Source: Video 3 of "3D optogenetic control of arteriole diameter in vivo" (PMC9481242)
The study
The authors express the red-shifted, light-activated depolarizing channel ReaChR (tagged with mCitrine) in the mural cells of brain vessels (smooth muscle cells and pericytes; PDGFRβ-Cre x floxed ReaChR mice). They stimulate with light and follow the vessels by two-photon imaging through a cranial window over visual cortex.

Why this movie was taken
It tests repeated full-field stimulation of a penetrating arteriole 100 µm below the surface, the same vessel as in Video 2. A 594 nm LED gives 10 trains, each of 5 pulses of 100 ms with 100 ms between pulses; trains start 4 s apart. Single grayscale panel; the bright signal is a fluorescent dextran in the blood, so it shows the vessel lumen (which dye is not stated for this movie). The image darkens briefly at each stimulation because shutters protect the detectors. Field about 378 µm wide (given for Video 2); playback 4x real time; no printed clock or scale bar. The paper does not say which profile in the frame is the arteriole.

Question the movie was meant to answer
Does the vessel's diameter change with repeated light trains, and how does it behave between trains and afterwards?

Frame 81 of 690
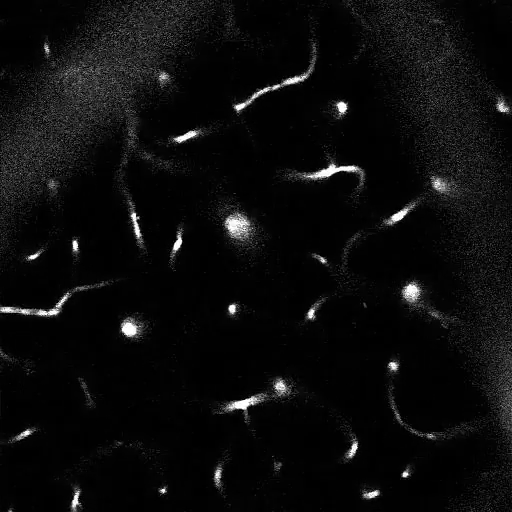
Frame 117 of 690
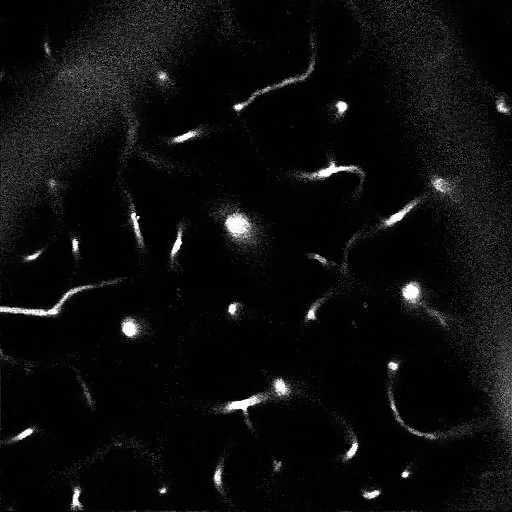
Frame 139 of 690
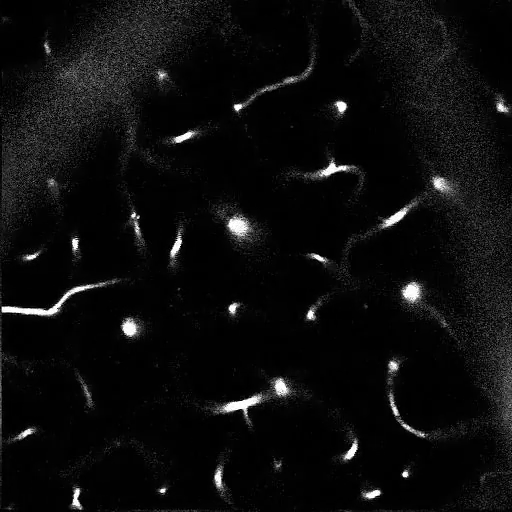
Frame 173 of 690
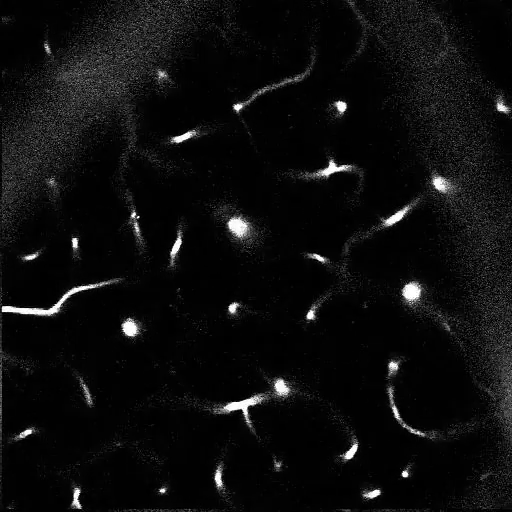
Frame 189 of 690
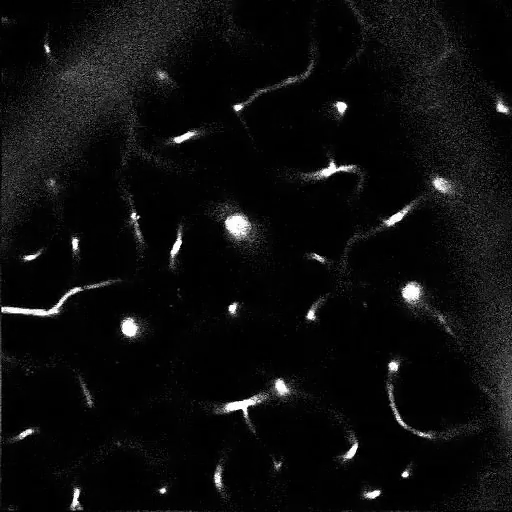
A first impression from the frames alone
The cortex shifts reversibly in depth over the series, and its capillaries act as a depth gauge. Seen: the branched capillary and the long one above the arteriole fade during the trains. Over the same frames the T-shaped capillary gains a longer stem, the lower arc brightens and the small profile below the arteriole gains a comma-like tail. Most of this reverses by frames 551-689. Inference: opposite and reversible changes in different capillaries fit a slow axial tissue displacement. It may result from lost blood volume or altered tissue pressure during sustained constriction, so the optogenetic stimulus may deform the cortex mechanically. Heating by the LED or animal motion could do the same.

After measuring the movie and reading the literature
Light trains that constrict arterioles move the cortex
In one patch of mouse cortex, each of ten light trains that narrowed an arteriole also shifted the tissue through the microscope's focal plane, and the tissue drifted back more slowly than the arteriole reopened; whether the narrowing or the light itself moved it is untested.

What moves the tissue is untested: no opsin-negative LED movie at depth exists here, and the model comparison I could run favours the light over constriction (97.5% against 92-95% of variance). What is seen is firm, but in one field of one mouse.

In an overlay of resting and stimulated frames, tilted capillaries split into one end seen only at rest and another seen only during stimulation, and new segments appear. In the lower-right arc one limb brightens fourfold while the other loses more than half its signal; the one capillary measured keeps its width. Narrowing, lost flow or fading dye cannot easily do that; a moving optical section does. Of 91 vessel tiles, 18 brighten and 34 fade with it.

It is not slow drift. A depth index built from capillaries alone rises at 10 of 10 trains by at least 6.6 times the resting noise, and at none of six light-free pseudo-trains. It climbs from 0.37 to 1.10 and falls to 0.12 by the end, not quite to rest. Video 2, one train in the same field, shows the same pattern at smaller size. Three other movies, at other depths or with less widespread stimulation, do not show it, and one is ambiguous.

The image border adds separate evidence. The movie had been registered by circular shift, so rows from the top reappear at the bottom. Up to four rows and two columns (about 3 and 1.5 um) wrap around, in step with the depth index (rows r=0.92). Tilted vessels may contribute to this. The Methods read do not mention it.

The displacement is not a copy of the arteriole. It peaks later in 8 of 10 trains, earlier in 2, and takes 106 frames to halve against 22-53 for the lumen. I think widespread constriction removes blood and the soft tissue shifts and slowly refills (about 60%). Heating is the chief rival (about 25%). Against heating, the index rises for about 20 frames after the light ends in Video 2, though conducted heat could lag. YFP controls rule out light-driven diameter change, not motion. Depth in micrometres and direction are unknown.

The paper mentions XY shifts in one surface legend and otherwise plots diameter. Known work shows dilation pushing cortex radially, with vertical motion as noise. The new part is the train-locked shift along depth. A practical inference, untested: some of the slow trend at 100 um in Figure 2H may reflect a changing section. A resting z-stack and an opsin-negative LED series would settle it.

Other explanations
1. Direct effect of the light, mainly heating of tissue, window or immersion water (about 25%). For: the light integral alone fits best; heat would accumulate and decay slowly. Against: the index goes on rising about 20 frames after the train in Video 2, though heat conduction could lag. YFP controls under repeated LED show flat diameters, 16 vessels in 3 mice, but motion was not reported.

2. Light-evoked body movement or arousal (about 8%). Against: smooth multi-second waveform on every train; state of this animal is not given for the movie.

3. Spontaneous focus drift (under 2%). Against: 10 of 10 trains step, 0 of 6 pseudo-trains do.

4. Capillary constriction, flow loss or dye fading as main cause (under 3%). Against: opposite ends of one capillary change oppositely, new segments appear, width unchanged in the one measured. Flow loss is reported in the paper and may contribute to fading.

5. Registration artefact (under 2%). Whole-pixel shifts cannot create new sections. But tilted vessels crossing focus could create part of the apparent lateral shift.

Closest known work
Nearest: PMC7441569 (passages opened). Same: two-photon evidence that arteriole diameter change deforms mouse cortex. Differs: dilation, radial in-plane motion with no delay; vertical motion (up to 5 um) treated as noise; inward motion on constriction predicted by the model was not observed.

PMC12061420 (passages opened): lower blood volume lowers brain volume and draws in CSF; human MRI, no optogenetics.

PMC12119086 (passages opened): discards two-photon data with visible z-motion and holds that windows prevent much axial motion.

PMC7318612 (abstract only): z estimated from a reference volume with vessels, the test needed here.

Left as new: a train-locked, accumulating, slowly reversing displacement along depth during optogenetic constriction, in one field.

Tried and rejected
- Spontaneous drift: rejected by pseudo-trains (0 of 6) and quiet baseline.
- Capillary constriction or dye loss: rejected by opposite changes within one vessel.
- My own first argument that a leaky integral of constriction identifies the cause: withdrawn, because the light integral fits better.
- A uniform lag behind the arteriole: narrowed to 8 of 10 trains.
- Dark-border test returned zero; searching for wrapped bright rows found the circular shift.
- Baseline difference between Videos 2 and 3 as a depth calibration: r=0.17, no use.
- Outward and return paths at matched index: r=0.82, 0.93, 0.96, partly built in by the matching.
- Direction from the bands: suggestive only.

